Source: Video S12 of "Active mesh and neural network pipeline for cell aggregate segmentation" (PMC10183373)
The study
The authors build a pipeline combining a neural network with deformable 3D meshes to segment and track cells in small aggregates, and apply it to live mouse mammary gland organoids grown in Matrigel.

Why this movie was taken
It displays the segmentation of one of six organoids ("Movie 6"). Organoids came from healthy mammary glands, with tdTomato-labelled membranes and SiR-DNA-labelled nuclei, imaged by dual-view oblique plane light-sheet microscopy every 11 min for 24 h. No raw fluorescence is shown: this is a single-panel 3D rendering of computed meshes. Solid volumes are nuclei (automated, then manually corrected and tracked); wireframes are cell membranes (automated, uncorrected). Colours distinguish cells and are not marker intensities; the paper does not explain how they are assigned. Centroid motion is removed and the view follows solid rotation of the organoid, so whole-organoid displacement and turning cannot be read directly. No clock or scale bar; a nucleus is about 8 µm across.

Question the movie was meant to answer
How do the number, shape and relative positions of the cells and nuclei in this organoid behave over the day of imaging?

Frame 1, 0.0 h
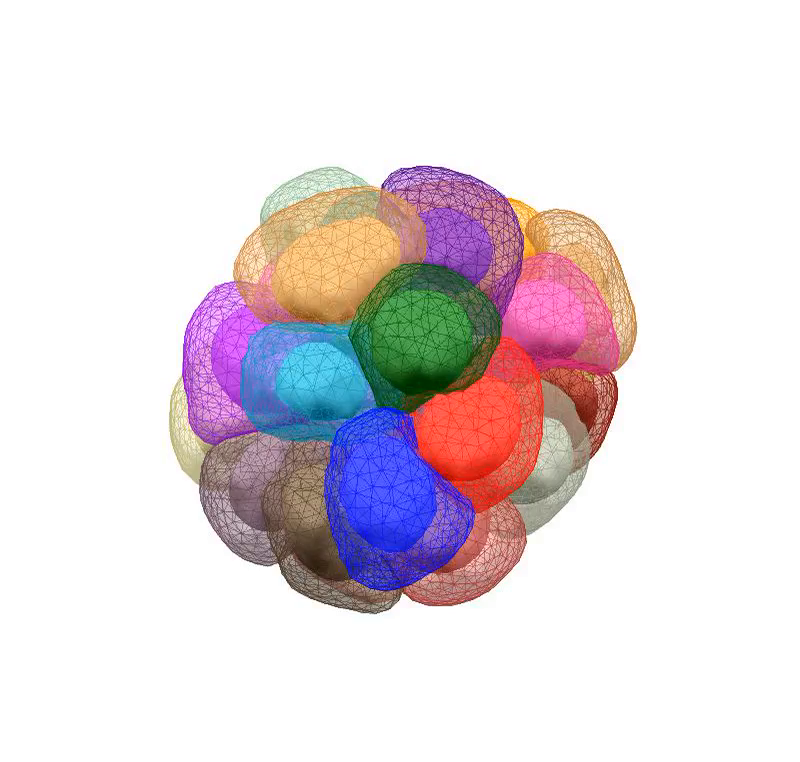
The system is a young mammary epithelial organoid, a compact ball of cells from healthy mouse gland growing in Matrigel. In such tissue, E-cadherin junctions and cortical actomyosin generally hold the cells together, while integrins grip the laminin-rich matrix outside. From other work, these clusters can grow by division, swap neighbours, rotate together, and later polarise around a lumen. The reconstruction tests this cell by cell over a day: who divides, who changes shape and who changes neighbours. Collective rotation has been subtracted, so the movement left to see is mostly relative.

At the start, the organoid is a tightly packed, roughly spherical cluster. About eighteen cells can be made out from this side, and it spans roughly four nuclear diameters, or some 35 µm. Cells bulge outward where they face the matrix and flatten or form corners where they press on neighbours, as expected when cortical tension competes with adhesion. Each clearly visible cell holds one large, smooth nucleus filling much of its volume, with no paired daughter nuclei evident. Nuclei vary: most are round to oval, but one large cell near the upper edge has a distinctly elongated nucleus, perhaps flattened along the surface or simply larger late in the cell cycle. The outer cells hide the interior, so a lumen can be neither seen nor excluded.

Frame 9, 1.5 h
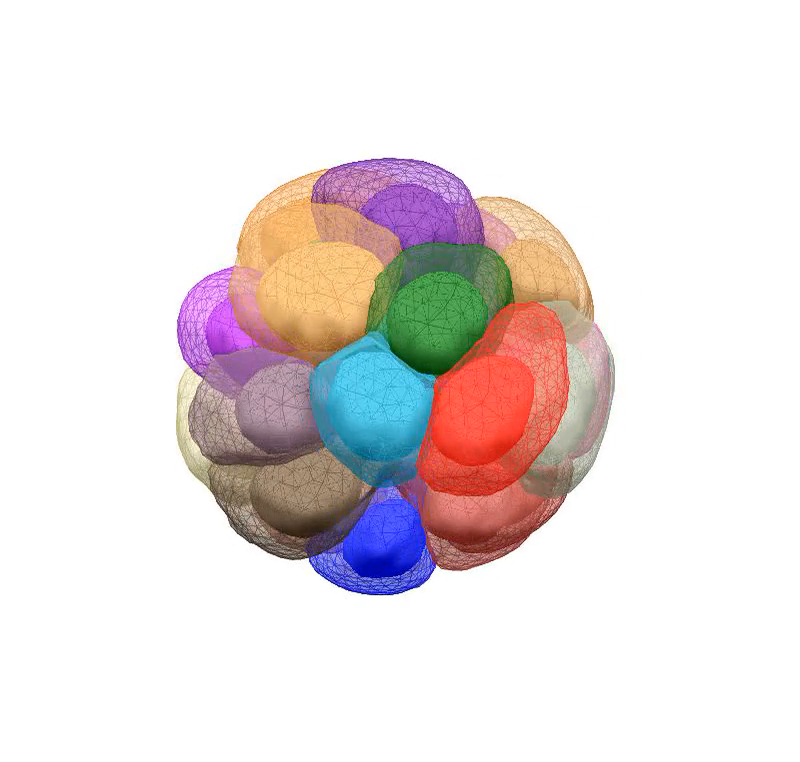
The organoid is behaving like a fluid epithelium: its cells trade neighbours without losing cohesion. At the start, two cells on the near face touched at their tips and kept the cells on either side of them apart. Between 0.2 and 0.5 h that contact opened and the flanking pair met. Their shared border then lengthened as one of them slid into the gap and showed more of its nucleus. One of the separated cells meanwhile moved to the lower rim and narrowed to a wedge, while several neighbours shifted the opposite way, so whole-organoid turning alone cannot explain it.

This resembles a T1 exchange. In other epithelia, actomyosin shortens one junction while cadherin contacts remodel, and cell crawling on matrix could also contribute. Rim cells entering or leaving view may reflect residual rotation, and the wedge's smaller nucleus may be foreshortened. No division is visible; the elongated upper nucleus now looks rounder, so it may simply have been seen from a different angle.

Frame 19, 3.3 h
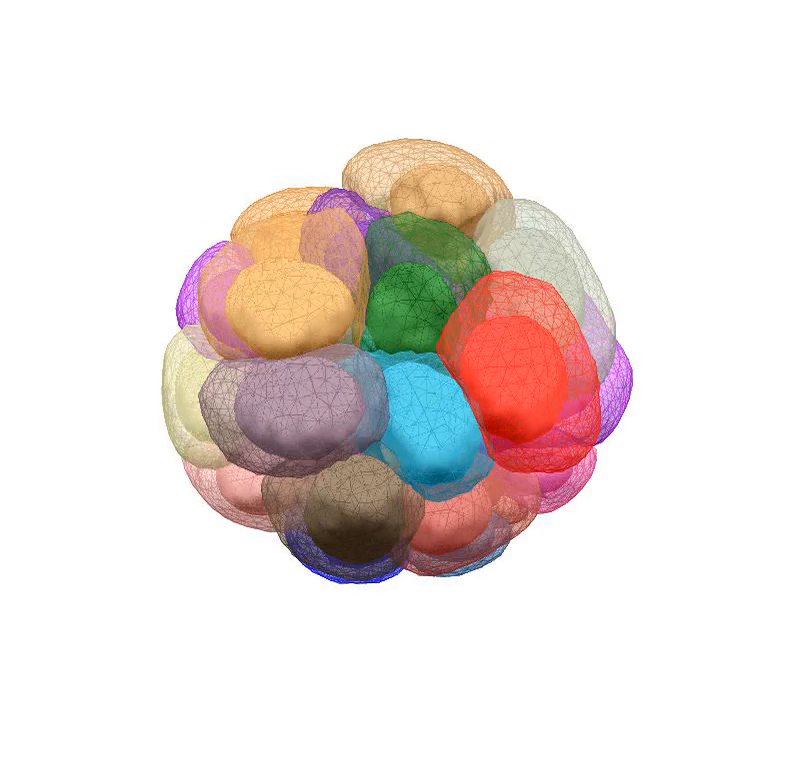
The cells keep exchanging neighbours, now in a second place. The central near-face cell first stretches toward the lower rim, reaching the wedge cell by 1.8 to 2.0 h. From about 2.4 h, the cells flanking that contact converge and meet, cutting it off on the visible surface while the wedge cell slips behind them. Because the flanking cells approach from opposite sides, rigid turning cannot explain this; it looks like another T1 exchange, probably driven by junction shortening, crawling on matrix, or both.

The central cell's nucleus lengthens and tilts along with its cell, suggesting that squeezing neighbours or the cytoskeleton deform it, though a changing view may contribute. Upper and right-hand rim cells move in a shared swirl, sweeping a new cell to the top as the former top cell sinks between neighbours. This could be residual rotation or coordinated migration.

The wedge cell broadened by 2.0 h, so its earlier narrowness was transient or foreshortening. New cells at the rim come round from behind; no division is visible.

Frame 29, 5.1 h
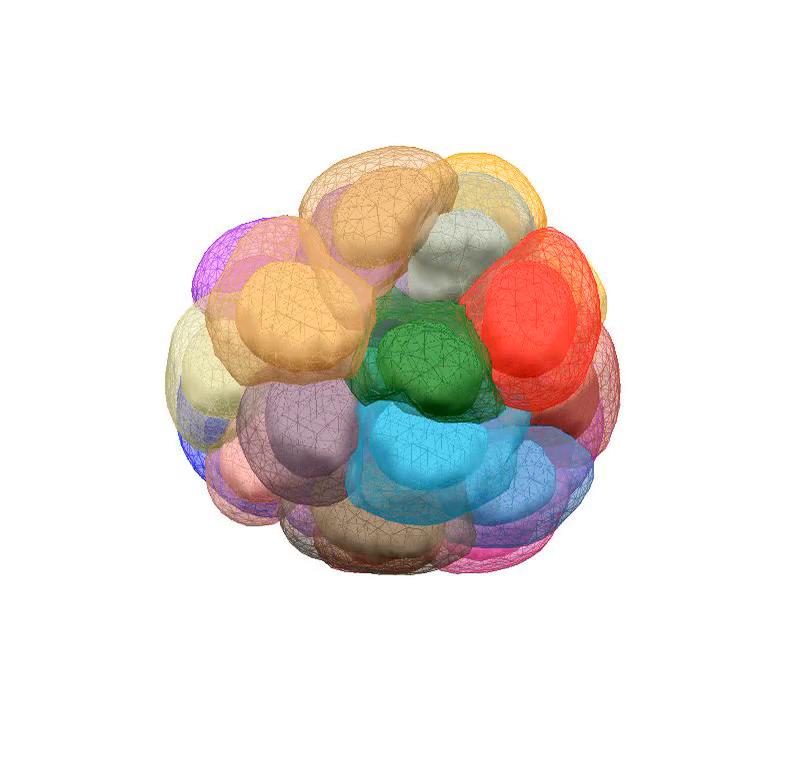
The organoid keeps remodelling its surface, with one cell pushing out between its neighbours. The cell above the central one is partly covered by it at 4.2 h. By 5.1 h this cell overlaps the central cell's upper edge and shows its whole nucleus, while the right-hand cell moves up and loses most of its border with the central cell. Above, the top cell slides forward until it meets the upper-left cell across the gap the emerging cell had occupied. Crawling, changing junction tension or both probably drive this; a tilting view could exaggerate the emergence.

Cells along the right and top rims keep swirling, but two lower-rim cells separate, one toward each side, which a single rigid rotation would not easily produce.

The central cell's elongated nucleus is rounder by about 3.8 h, while its left neighbour's turns from crosswise to upright. Reversible squeezing or reorientation could explain both. No division is visible.

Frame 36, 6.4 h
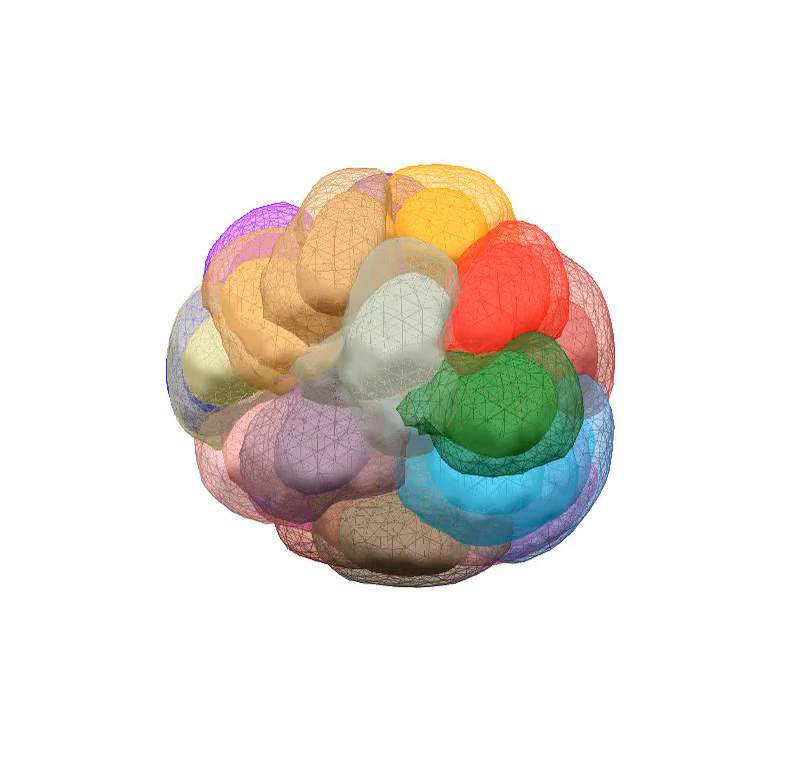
The organoid's outer layer is intercalating again, as the pale cell that sat between the top and right-hand cells drives into the middle of the near face. Its nucleus comes fully into view by 5.5 h. By 5.8 h its body overlies the cell that emerged earlier and reaches the left neighbour; by 6.4 h its lower lobe wedges toward the former central cell.

The displaced cell loses its surface contact with the upper-left cell and shifts right, beneath the right-hand cell, spreading over the former central cell. It trails a tapered process at 6.2 to 6.4 h, perhaps a rear still held by adhesions, although the uncorrected membrane mesh makes its exact shape uncertain. The right-hand cell moves the opposite way, so rigid turning cannot explain the exchange. Crawling with cadherin junction remodelling is plausible.

The displaced cell's nucleus looks narrow at 5.5 to 6.0 h, then rounder, consistent with transient squeezing, though partial covering contributes. No division is visible.

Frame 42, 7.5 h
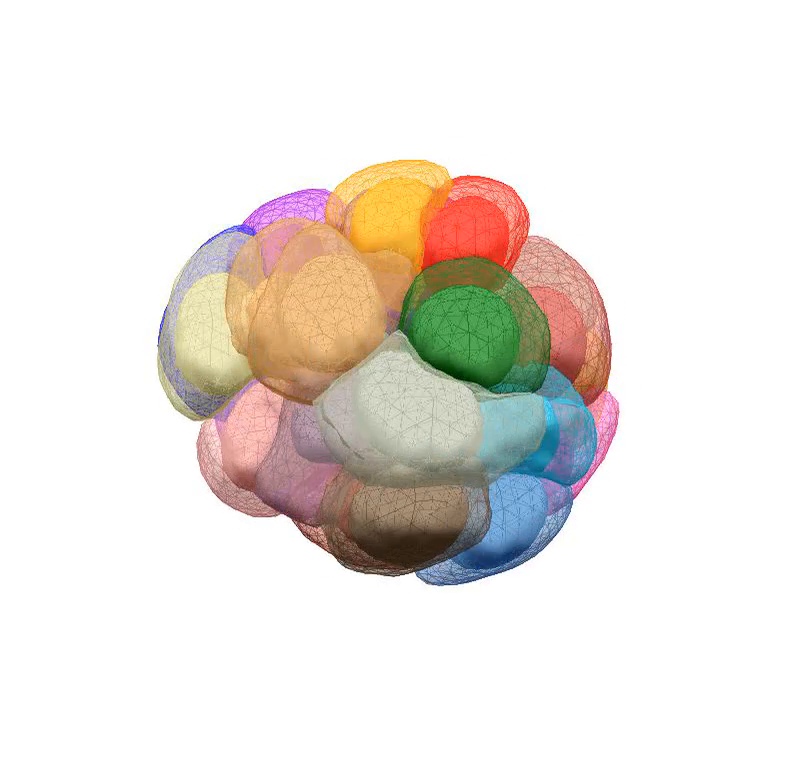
The pale cell completes its insertion through the outer layer and turns as it goes. Its body travels toward the lower rim, fanning out at 6.9 to 7.1 h with corners reaching between its neighbours. The corner facing the former central cell then lengthens over that cell through 7.5 h, while the opposite one shortens, suggesting a protrusive front and retracting rear. Rac-driven actin and integrin grip on matrix could power this, but are not shown.

The previously displaced cell moves the opposite way, toward the top, so rigid turning cannot explain the exchange. The former top cell slides forward over the original upper-left cell and almost hides it by 7.5 h, becoming the new upper-left cell of the near face. With the displaced cell it closes in behind the pale cell, cutting that cell off from the right-hand cell. The displaced cell's tapered process is gone by 6.5 h, so it was either a rapidly released rear or a membrane-mesh error.

The pale nucleus turns from upright to crosswise with its cell, consistent with cytoskeletal coupling or squeezing. No division is visible.

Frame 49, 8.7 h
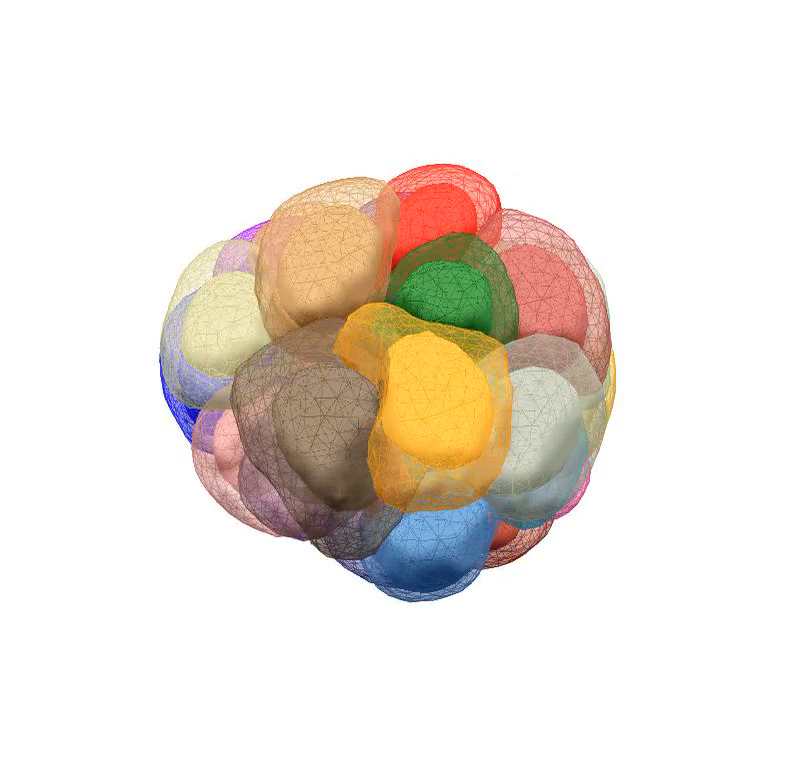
Another cell now drives through the outer layer, and its neighbours reseal behind it. The cell at the top rim, just behind the upper-left cell, pushes a pointed front between that cell and the previously displaced cell by 7.8 h. It travels nearly two nuclear diameters into the middle of the near face by 8.7 h, wedging between the pale cell and the lower-rim cell.

The lower-rim cell moves the opposite way, up the left flank, so rigid turning cannot explain the exchange. It meets the upper-left cell, which has retreated toward the top and touches the displaced cell again, closing the path. A tapered rear still trails across this junction, consistent with crawling while adhesions hold the back, though the membrane mesh is uncorrected.

The invader's nucleus stretches along its path at 8.4 to 8.5 h, then becomes rounder, suggesting transient squeezing. The pale cell withdraws its rear corner and advances over the former central cell, supporting the earlier front-and-rear reading, although the invader may also push it. No division is visible.

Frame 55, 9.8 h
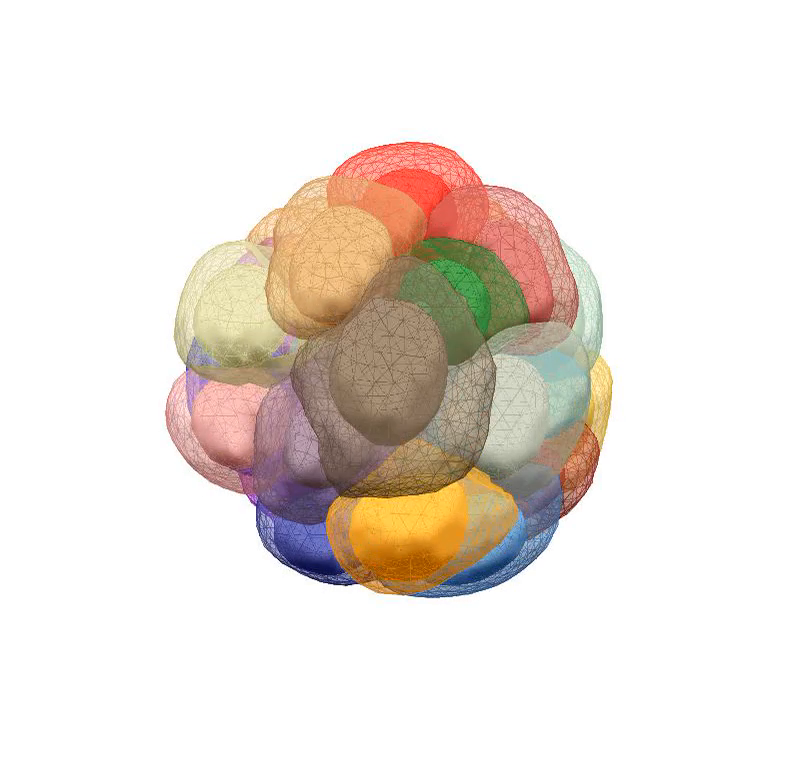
The invading cell clears the middle of the near face, and the former lower-rim cell fills the space behind it in another neighbour exchange. The invader draws in its tapered rear by 8.9 h and heads for the lower rim, travelling a little over one nuclear diameter by 9.8 h. It loses the displaced cell by 9.1 h, its rear still narrowing to a point, which fits a crawling cell releasing its last adhesions.

The former lower-rim cell first moves up, spreads over the displaced cell's edge, then swings right. By 9.5 h it reaches the pale cell, sealing the gap, and by 9.8 h overlaps both pale cell and invader. The pale cell barely moves, so rigid turning alone cannot explain this; protrusion and junction remodelling probably combine.

The invader's nucleus is upright at 8.9 h, then rounder and slightly crosswise as its cell broadens, while the follower's lengthens upright, consistent with nuclei deforming with their cells. New lower-left rim cells come round from behind. No division is visible.

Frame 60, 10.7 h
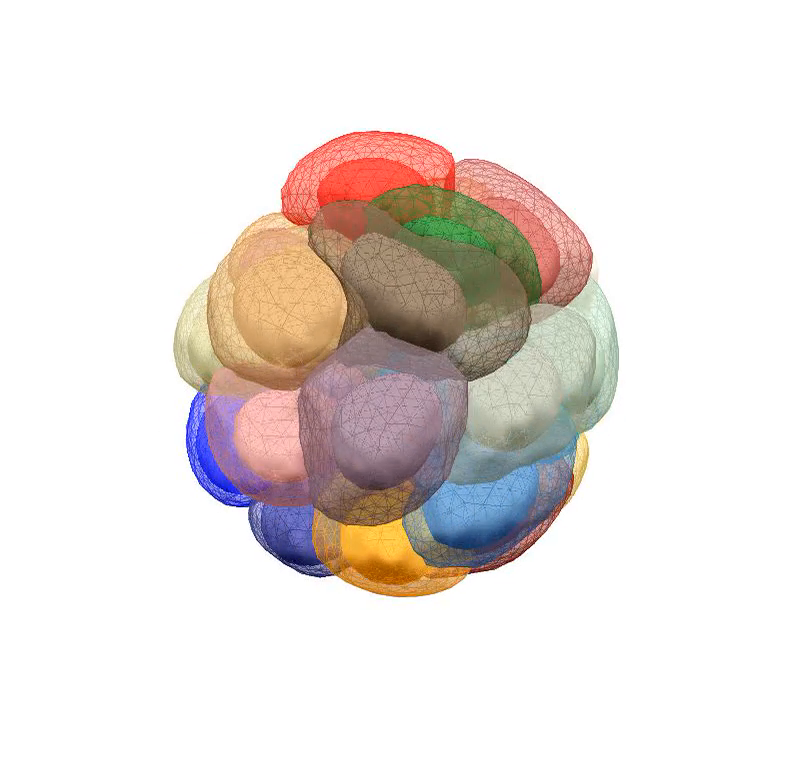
The organoid rearranges the middle of its near face again, as the follower (the former lower-rim cell) retreats toward the top and its lower-left neighbour takes its place. The neighbour's body emerges from under the follower between 10.0 and 10.2 h and spreads over the invader's edge. The follower pulls its lower end off the invader by about 10.4 h, and by 10.7 h the neighbour meets the pale cell, completing what looks like another T1 exchange. The pale cell barely moves while the follower rises and the upper-left cell descends, so rigid turning alone cannot explain this.

The follower also pushes a blunt lobe between the upper-left and displaced cells, reaching the top cell by 10.7 h. It may be crawling toward that junction, or the incoming neighbour may be pushing it. Its nucleus tilts from upright toward crosswise and looks narrower by 10.7 h, consistent with turning and squeezing with its cell, though viewing angle may contribute. The neighbour's nucleus stays nearly round, so this passage need not strongly deform a nucleus. No division is visible.

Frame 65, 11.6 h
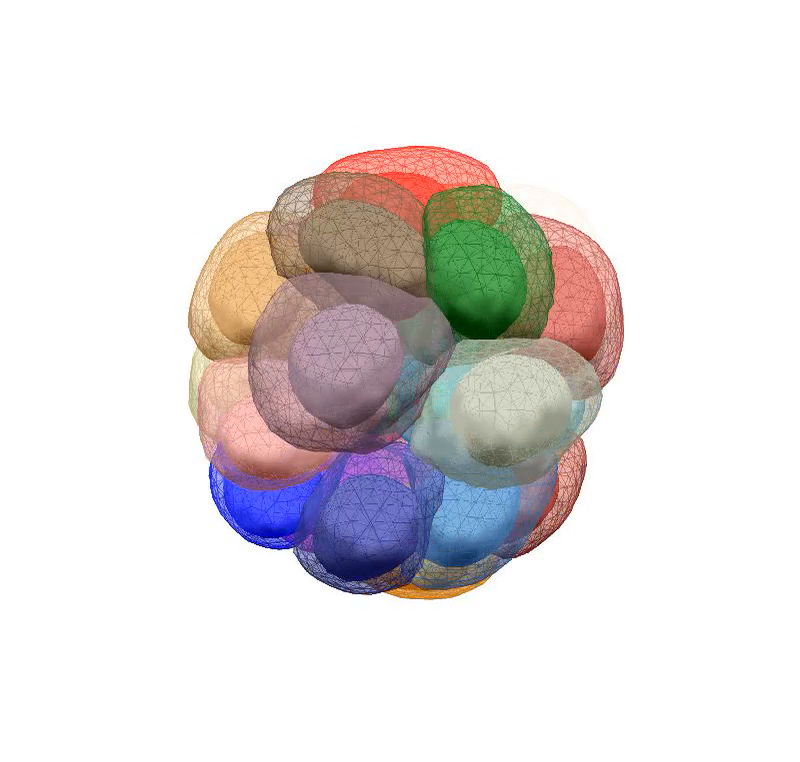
The organoid reseals its outer layer at two sites. The follower continues toward the top, its body and nucleus moving in the direction of the lobe it pushed out earlier while its opposite end retracts, which favours crawling, though neighbours may push too. The displaced cell descends from beneath it and shows its whole nucleus. By 11.1 to 11.3 h it borders the pale cell and the cell that replaced the follower, cutting the follower off from the pale cell in another likely T1 exchange. The pale cell barely moves, so rigid turning alone cannot explain this.

As the replacement cell pulls away from the lower rim, other cells show in the cleft above the invader. A lower-left rim cell then slides across, meeting the rim cell beneath the pale cell by 11.5 h, and the invader slips behind both. The replacement cell's thin spike toward the pale cell at 11.5 h is gone by 11.6 h: perhaps a last adhesion, or a membrane-mesh error. No division is visible.

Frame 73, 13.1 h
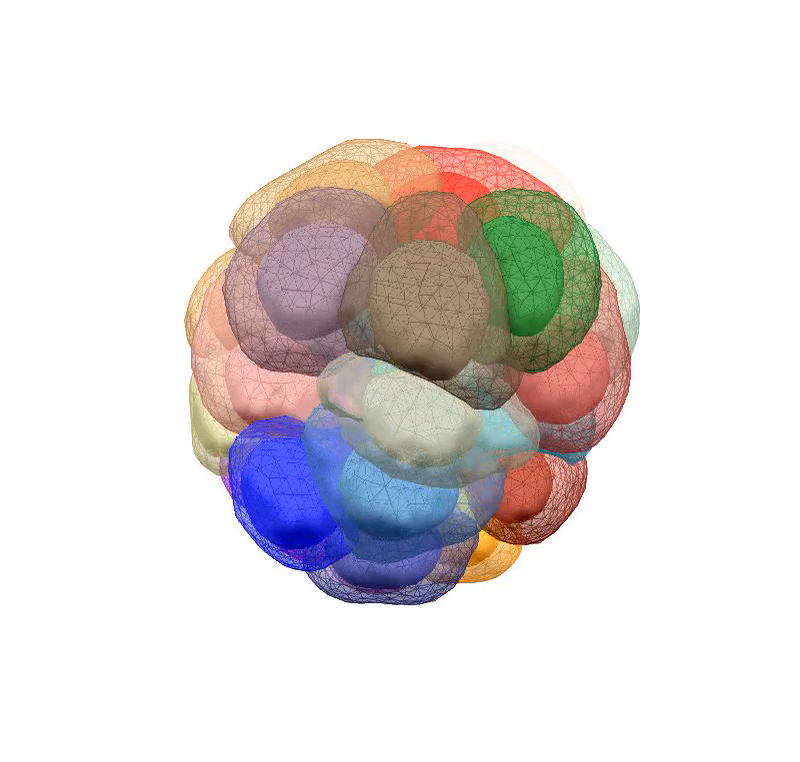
The organoid partly reverses its last exchange. The follower, which had been heading for the top, drives back down between the replacement and displaced cells. Its pointed front is between them by 11.8 h and reaches the pale cell by 12.2 h; by 12.4 h its broad body separates them and overlaps the pale cell. The replacement cell moves up and outward as the follower descends, so rigid turning alone cannot explain this. The reversal weakens my earlier reading of persistent crawling: front and rear may have switched, or neighbours may push the follower back and forth.

The follower's nucleus turns from crosswise to upright, looking narrow at 12.2 h while partly covered, then broad.

Lower down, the lower-left rim cell first slides over the rim cell beneath the pale cell. That covered cell re-emerges above it at 12.5 h, next to the pale cell, and spreads over it by 12.9 h as it sinks toward the rim. The pale cell and its nucleus flatten crosswise between the follower and the re-emerged cell, suggesting compression, and the pale cell extends a lobe leftward by 13.1 h. No division is visible.

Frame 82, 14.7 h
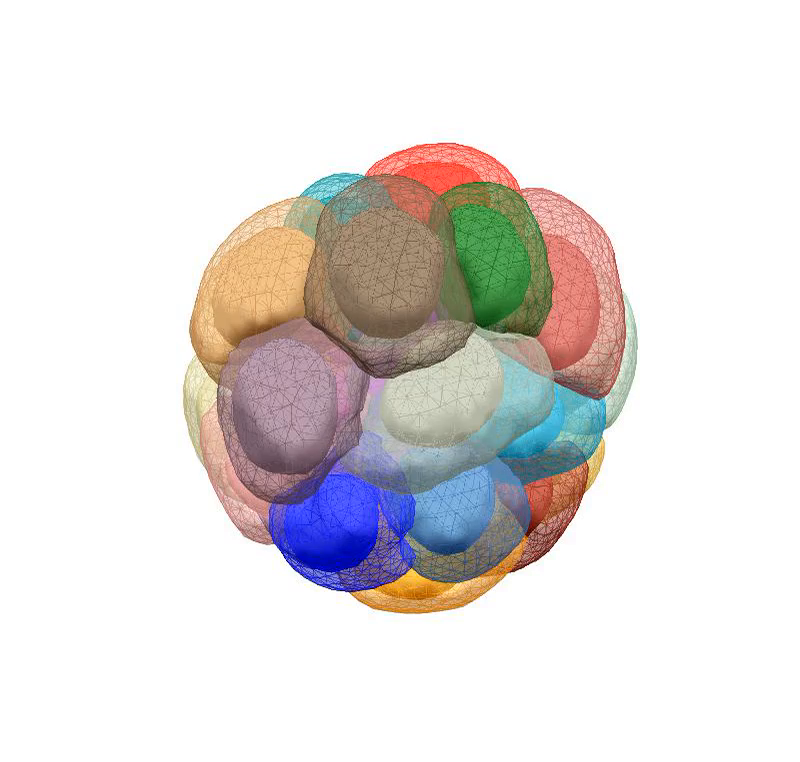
The outer cells circulate around the pale cell as the replacement cell moves into a new position on its left. After about 13.8 h the replacement cell descends roughly one nuclear diameter, covering the left-flank cell and reaching the lower-left cell by 14.5 h. The upper-left cell follows and borders the follower by 14.7 h. Left-flank cells descend, lower ones shift right, the right-hand cell rises and top cells move left. That shared swirl could be residual rotation or coordinated migration, but the changed contacts also require local rearrangement.

The follower retreats again, flattening crosswise by 13.8 h, then turning upright and narrower by 14.2 h. Its lower edge overlaps the pale cell again by 14.7 h, supporting back-and-forth pushing or polarity switching. The pale cell and its nucleus round up as the follower withdraws, then stretch obliquely as it returns, favouring reversible compression.

At 14.2 h a deeper cell shows in the cleft between these three, so no open lumen is evident there. No division is visible.

